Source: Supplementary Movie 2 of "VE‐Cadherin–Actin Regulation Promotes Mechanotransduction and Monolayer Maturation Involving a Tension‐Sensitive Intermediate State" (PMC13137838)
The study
The authors grow human umbilical vein endothelial cells (HUVECs) as monolayers, expose them to one-directional fluid flow in a cone-and-plate device, and follow actin, VE-cadherin and integrins.

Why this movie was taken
It covers the longer exposure to flow (title card: up to 4 hours). Confluent cultures (10^5 cells/cm²) are under steady shear stress of 18 dyn/cm². Left: cells expressing LifeAct-mCherry, which labels actin filaments. Right: cells expressing VE-cadherin-EGFP, which labels a cell-cell adhesion protein. Both are shown in grey. For each, a small overview (scale bar 20 µm) has a box marking the area enlarged below it (scale bar 10 µm). The white arrowhead probably marks flow direction. Clocks are hh:mm:ss and differ between sides: the last frame reads 03:56:30 left and 01:56:50 right. Methods give spinning-disk imaging every 10-20 s; the interval for this movie is not stated. The file opens with a title card.

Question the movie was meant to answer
How, if at all, do actin filaments, VE-cadherin at the cell borders and cell shape change during hours of flow?

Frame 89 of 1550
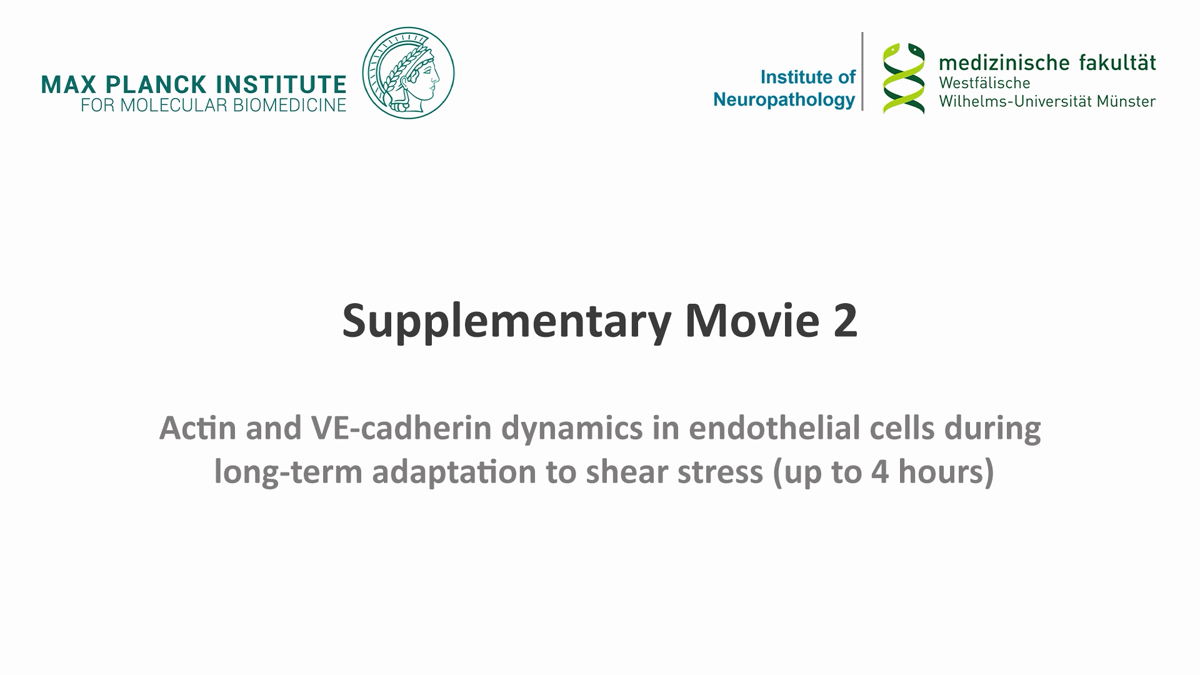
The system is a confluent sheet of human umbilical vein endothelial cells, the cell type that lines blood vessels and feels blood flow as a drag along its upper surface. VE-cadherin molecules on neighbouring cells bind each other across the border and, through catenins, couple to actin. Actin bundles along the junctions and stress fibres anchored to the matrix by integrins carry tension, while branched actin pushes out small protrusions that can renew cell-cell contacts. The borders must therefore hold the barrier closed and still let cells change shape.

In other work, flow is sensed partly at junctions, by a complex including PECAM-1, VE-cadherin and VEGF receptors, and endothelial cells under sustained laminar shear often elongate and align their stress fibres over many hours to a day. Here, 18 dyn/cm², within the arterial range, will test how far remodelling gets within about four hours, with LifeAct reporting filaments and VE-cadherin-EGFP reporting junctions. These are in separate cultures with different clocks, so actin and cadherin events cannot be matched within one cell.

The state of the monolayer is still unknown, because this frame is only the title card. "Adaptation" there is the authors' framing, not yet evidence of a response.

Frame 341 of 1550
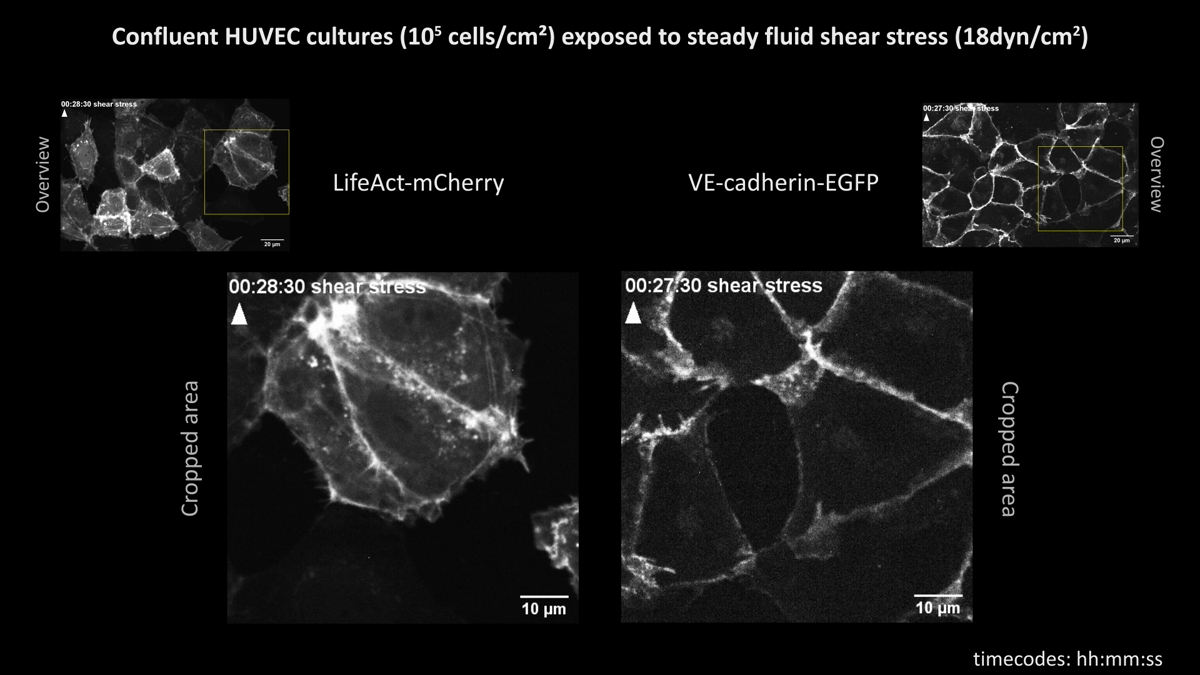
About half an hour into flow, these endothelial cells hold their contacts with a mixture of tension-bearing and actively renewed borders. Neighbouring LifeAct cells carry dense actin along shared borders, converging on a strongly labelled vertex, while short spikes stud the cluster's outer edge. A few long, thin fibres already run roughly along the flow just inside the outer side of one cell, so some parallel actin is present from the start. The outer edge is probably not free: LifeAct expression is patchy, and faint neighbours adjoin it.

In the other culture, VE-cadherin forms thin continuous lines around some cells, but jagged, finger-like stretches and broad patches elsewhere. In other endothelial work, fingers often mark junctions attached to stress fibres (PMC2845098), and patches form where a lamellipodium overlaps a neighbour (PMC7815704); both origins are guesses here.

Most cells are still polygonal, without a common elongation along the flow. Only one minute passes for actin and none for VE-cadherin. The authors' companion movie shows these fields before flow, when VE-cadherin borders were more fingered, so this is already a partly responded state rather than a baseline.

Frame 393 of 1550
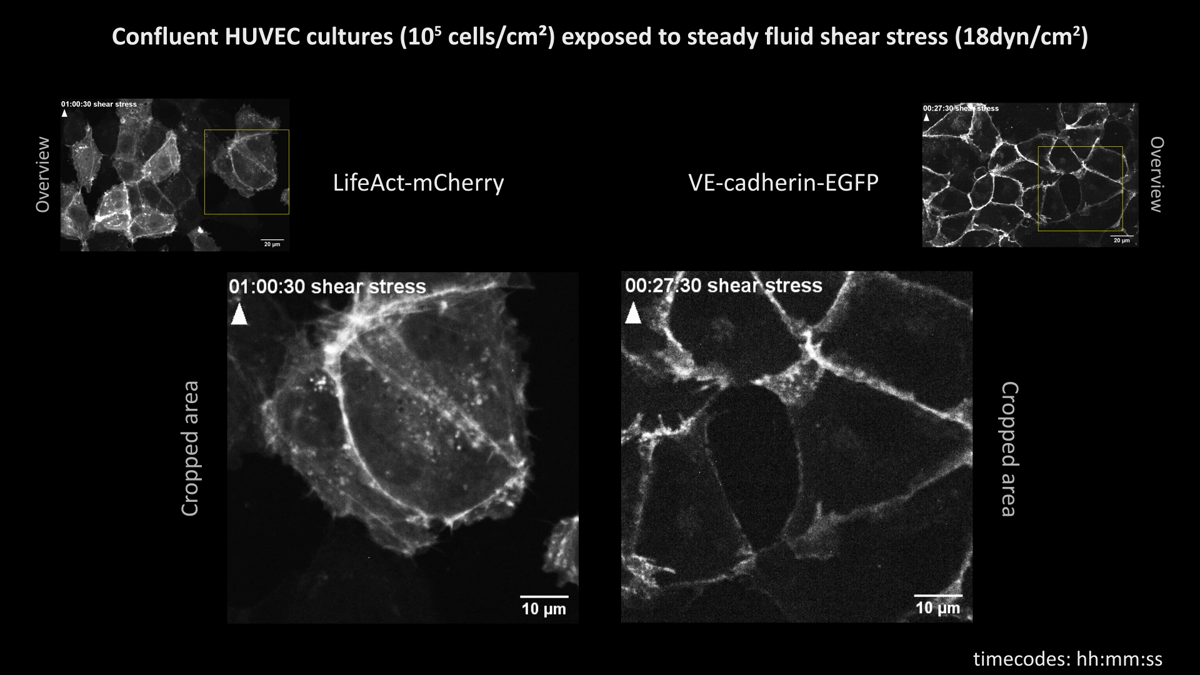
Over these 32 minutes, the endothelial cells reorganise actin border by border while staying attached. The middle cell of the LifeAct cluster gains a smoother, nearly continuous actin arc as its border with the flanking cell changes from straight to bowed and joins the actin along its lower edge. The opposite border starts as a broad, dense band and becomes narrower and weaker, and the clumped actin at their shared vertex becomes more linear. Because one border weakens while the other stays strong, bleaching alone is a poor explanation, though a focus shift could contribute.

Actomyosin tension is probably gathering filaments into the arc while branched, dynamic actin declines at the weakening border; myosin and Arp2/3 are not labelled. The flanking cell meanwhile spreads a thin, ruffled margin around the arc's lower end. A bright actin focus on the weakening border is transient.

The cells have not elongated along the flow. The VE-cadherin clock stays at 00:27:30, so its unchanged borders are not evidence of junction stability.

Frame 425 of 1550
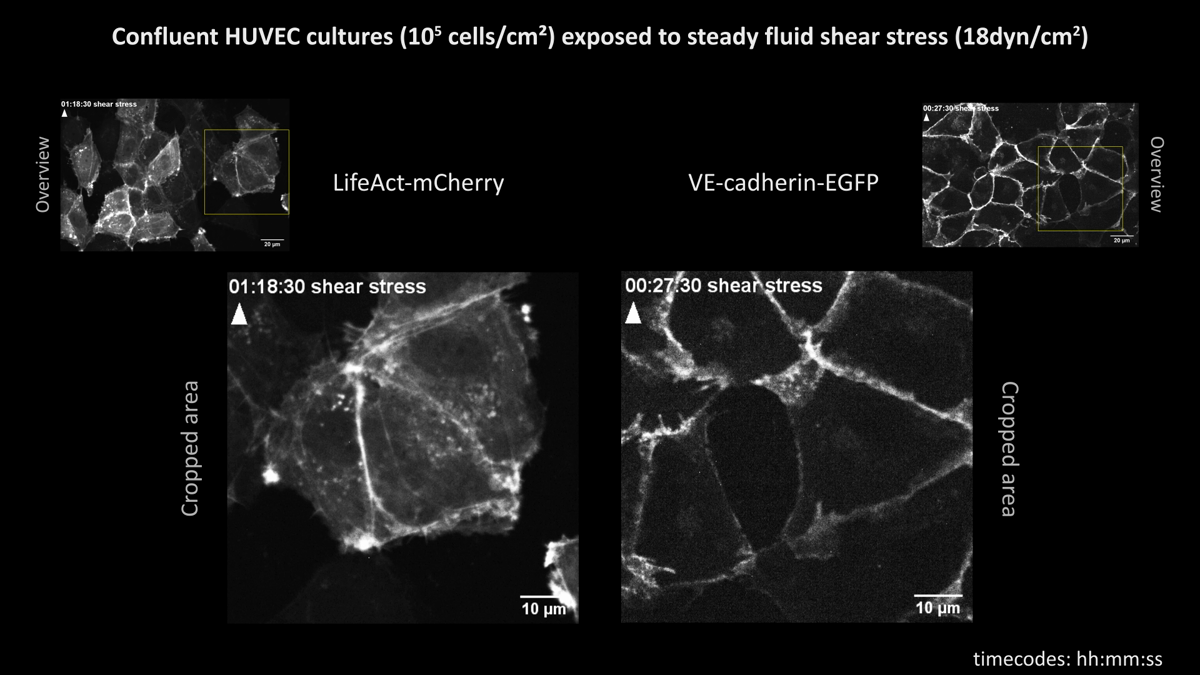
Over these 18 minutes, the LifeAct cells keep shifting their shared borders without separating. The middle cell's actin arc straightens into a taut-looking cable as its lower end moves toward the flanking cell. That flanking cell draws in the thin margin it had spread around the arc's end, and its rounded outline becomes angular, with dense actin foci at its corners. Retraction there probably lets the middle cell's lower corner advance, while contractility and a changed pull at the vertices straighten the border. Neither force nor myosin is measured.

From about 01:13, fine fibres also become clearer inside the middle cell, beside the cable. The opposite border stays diffuse and beaded, bending at its lower end where a dense, ruffled actin rim forms, so remodelling remains border-specific.

The cable now runs nearly along the flow, but one border is not monolayer alignment, and the neighbouring cells show no common elongation. The VE-cadherin clock still reads 00:27:30.

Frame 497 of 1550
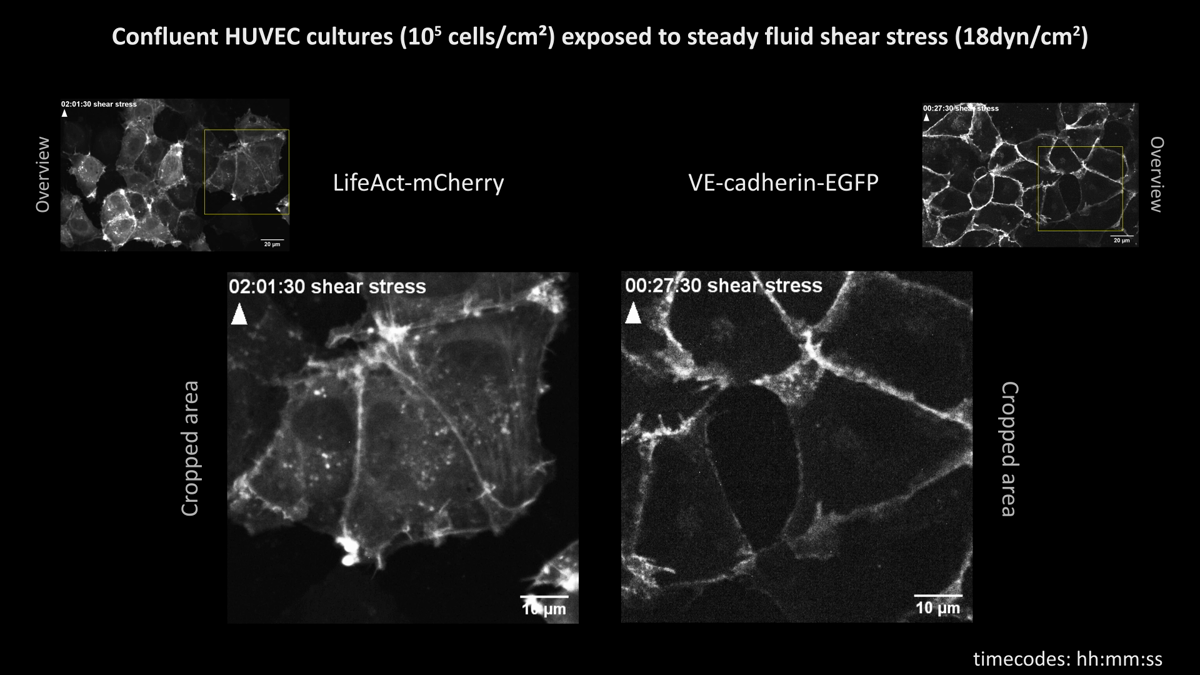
The LifeAct cells now rebuild the border that had been weakening, so its earlier decline looks like a step in remodelling rather than lasting loss. Between about 01:25 and 01:33, the diffuse, beaded actin between the middle and far cell condenses into a straight cable. The gain is brief: this cable thins again by 02:01, and the cable against the flanking cell, strongest at 01:18, also loses about half its actin contrast while staying straight. Actomyosin probably gathered the filaments, and tension then eased or was shared elsewhere; neither is measured.

From about 01:25, and clearly by 01:40, the far cell's outer side fills with more fine parallel fibres, roughly along the flow, where only a few long ones ran at the start. These are probably stress fibres, which could move load from both borders to integrin adhesions, although a focus change could help reveal them. Both flanking cells spread their outer margins, while the middle cell's dense lower rim thins and actin concentrates at the lower vertex.

Spreading sideways as well as along the flow means that parallel fibres increase locally without clear cell elongation. The VE-cadherin clock remains at 00:27:30.

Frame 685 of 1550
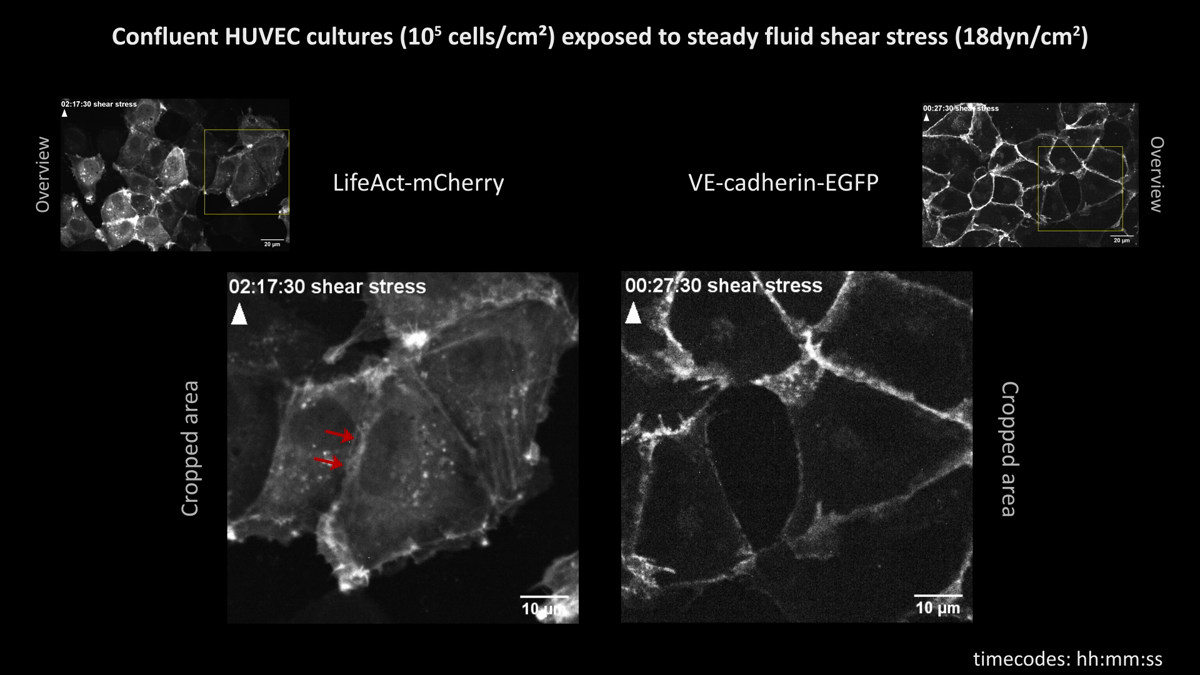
The LifeAct cells now lose junctional actin from both of the middle cell's borders, while the far cell strengthens fibres on its own side. The loss is clearest in the once-taut cable against the flanking cell: it broadens and bows by 02:07, and by 02:16 it is a diffuse, uneven band where the authors point. The border with the far cell stays a thin line but also fades. At its lower end the middle cell spreads a dense, ruffled lobe past the flanking cell, but the two still meet above it. Lower tension probably let the bundle come apart, with branched actin driving the lobe; in other endothelial work, such protrusions can rebuild VE-cadherin contacts (PMC7815704), not visible here. A focus shift may add haze, but fibres nearby remain sharp.

The far cell draws in the lower outer margin it had spread, as parallel fibres become distinct and converge near its lower corner. Contraction against integrin adhesions could narrow the cell this way, a local shape change rather than monolayer alignment. The earlier cable was therefore a temporary state. VE-cadherin remains at 00:27:30.

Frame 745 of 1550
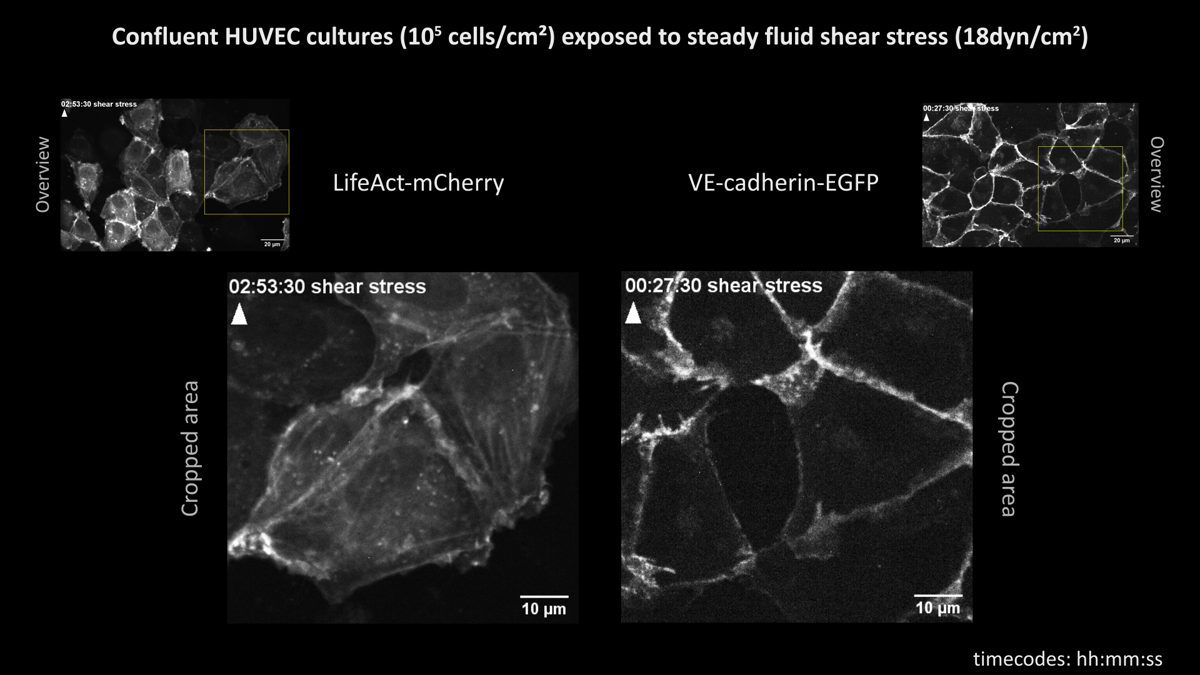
The LifeAct cells' two borders now diverge. The middle cell rebuilds a straight actin cable against its flanking cell, while its border with the far cell broadens and ruffles, so the earlier loss of the cable was reversible. Between about 02:40 and 02:53, the middle cell's lower lobe fills the notch under the flanking cell and reaches that cell's bright corner. Dense bundles running from this corner to the middle cell's apex are already straight at 02:44, while the lobe is still advancing, so bundling and spreading happen together. The corner is probably an anchorage against which actomyosin tightens the bundles; myosin is not labelled.

At the far border, the thin line the authors mark at about 02:30 gains a broad, irregular actin band by 02:48, probably branched actin in the middle cell's margin. From about 02:26, the dense actin that joined the upper vertex to the cell above comes apart. A dark space, spanned by thin actin strands, opens there, either a real gap or an unlabelled neighbour.

The far cell's fibres strengthen roughly along the flow, but the new cable is oblique and the middle cell widens, so no common elongation appears. VE-cadherin remains at 00:27:30.

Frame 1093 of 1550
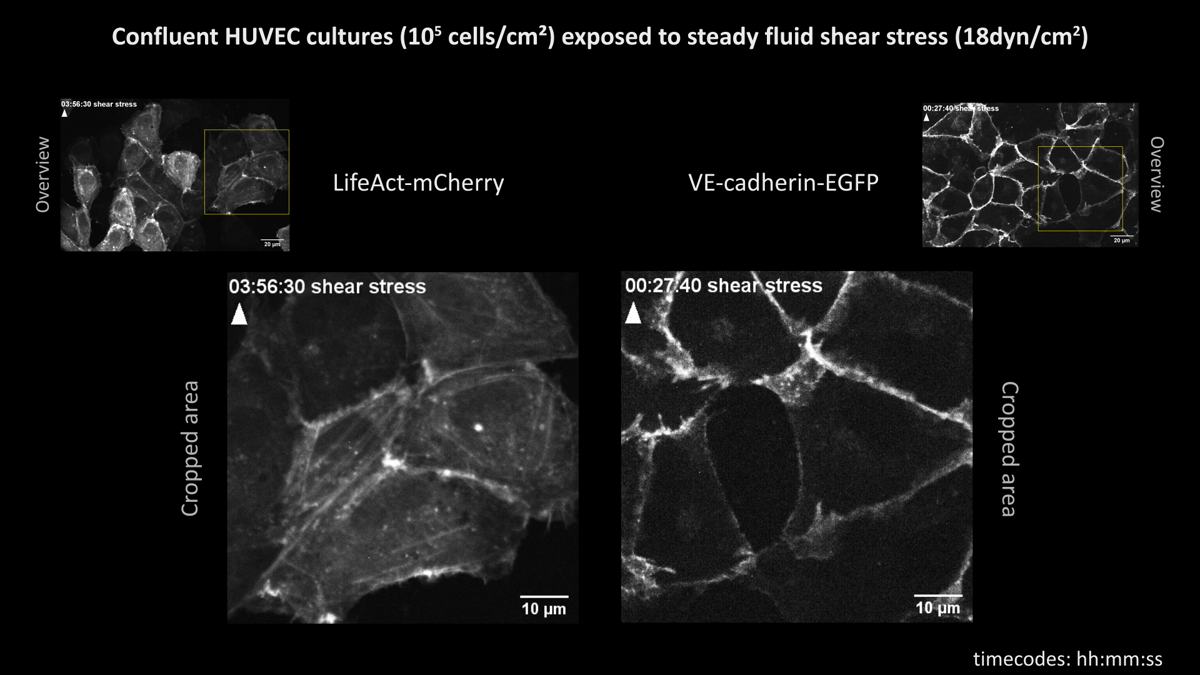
The LifeAct cells now rearrange their contacts: the flanking and far cells come together above the middle cell's apex, making it an internal vertex. At 03:10 the dark space there is still open, bounded on its far side by a thin actin strand, while the authors outline protrusions on several margins. By 03:18 the two cells have spread across most of it, and by about 03:33 they share a border with dense actin along it. Branched actin probably drives this spreading, but whether a true gap was sealed or an unlabelled neighbour covered cannot be told.

The broad actin band between middle and far cell condenses into a bowed cable, so this border changes state again. Parallel fibres, probably stress fibres, multiply in the flanking cell, and its outer edge gains a straight actin cable. These fibres run oblique to the flow, and the middle cell ends wider across it.

In the wider LifeAct field, actin turns slightly toward the flow axis, mainly in the group below and beside this cluster. The orientation index rises from about 0.07 to 0.17 (1 is full alignment), but it had briefly been as high at 01:18. With so few cells, this is at most a weak start of alignment.

LifeAct then stops at its last timepoint, so its later stillness is not stability. VE-cadherin has advanced only ten seconds, and the linear borders the authors mark are essentially its starting state.

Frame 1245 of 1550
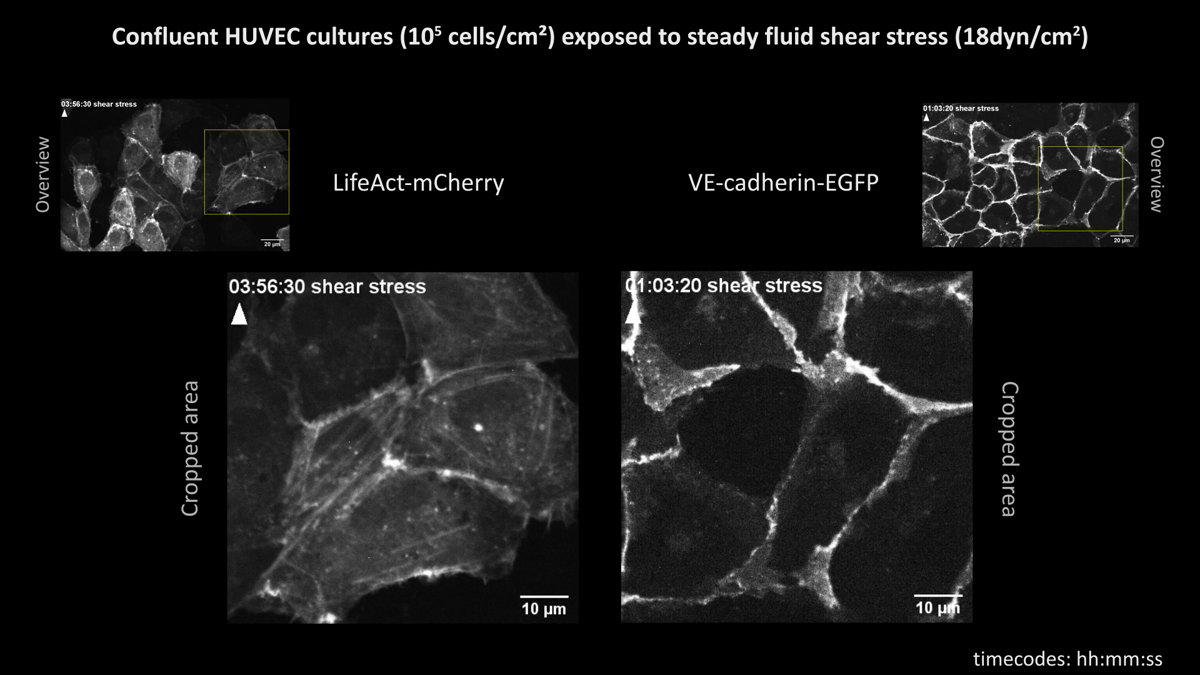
VE-cadherin now shows that endothelial cells reshape shared borders while staying joined. In these 36 minutes, the punctate patch at the upper vertex condenses into a dense plaque by about 00:39, then a linear border, before a broad patch returns at 01:03. This supports the earlier guess that patches mark overlapping lamellipodia whose new contacts are gathered into junctions, though actin is not labelled here. The fingered border on the left also simplifies, while a neighbouring cell above it grows a broad patch.

Below the oval, weakly labelled area, probably a low-expressing cell although a gap cannot be excluded, the left and right cells build a new contact. The oval's lower tip withdraws and this border lengthens to roughly 15 µm. The right cell narrows and extends as its patched lower margin advances, probably by branched-actin spreading plus contraction elsewhere.

That cell becomes longer obliquely along the presumed flow axis, but its neighbours do not share one elongation. LifeAct remains stopped.

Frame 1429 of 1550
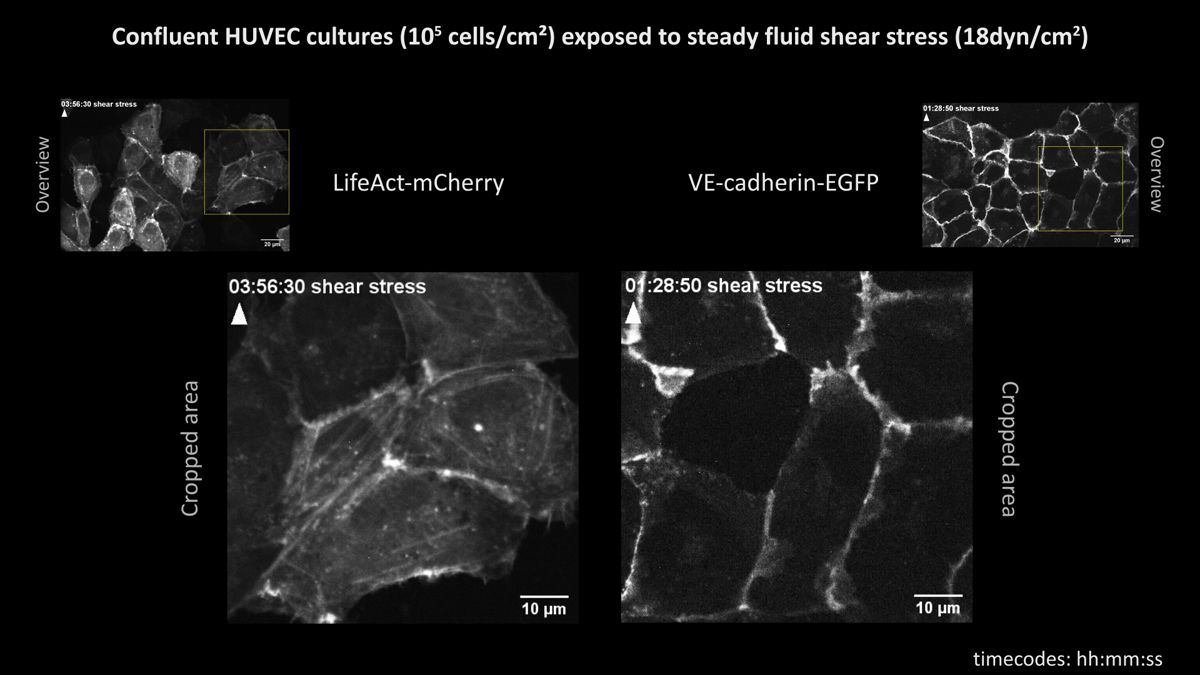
The endothelial cells now renew junctions from alternating sides and shift them toward the presumed flow axis. At the base of the narrow cell's left border, the VE-cadherin patch reaching over the left neighbour shrinks between 01:09 and 01:15. As it goes, another starts to bulge from the opposite side, higher up, and is largest at about 01:22 before shrinking in turn. The two cells probably take turns sending Arp2/3-driven lamellipodia beneath each other, though which cell owns each patch is inferred. In other endothelial cells, such patches form where lamellipodia overlap a neighbour and then gather into the junction (PMC7815704).

On the narrow cell's right border, a broad plaque extends toward the neighbour until 01:22, then thins into a steeper, jagged line. The lower border shifts outward and the upper corner inward, so the cell straightens but also widens below.

The upper vertex splits: thin strands span the separation at 01:09, and by 01:29 the two junction ends lie about 8 µm apart. The small cell above now faces the oval between them across a weakly labelled edge. This resembles neighbour exchange if the oval is a low-expressing cell, but gap enlargement remains possible. The upper-left patch becomes compact. LifeAct remains stopped.

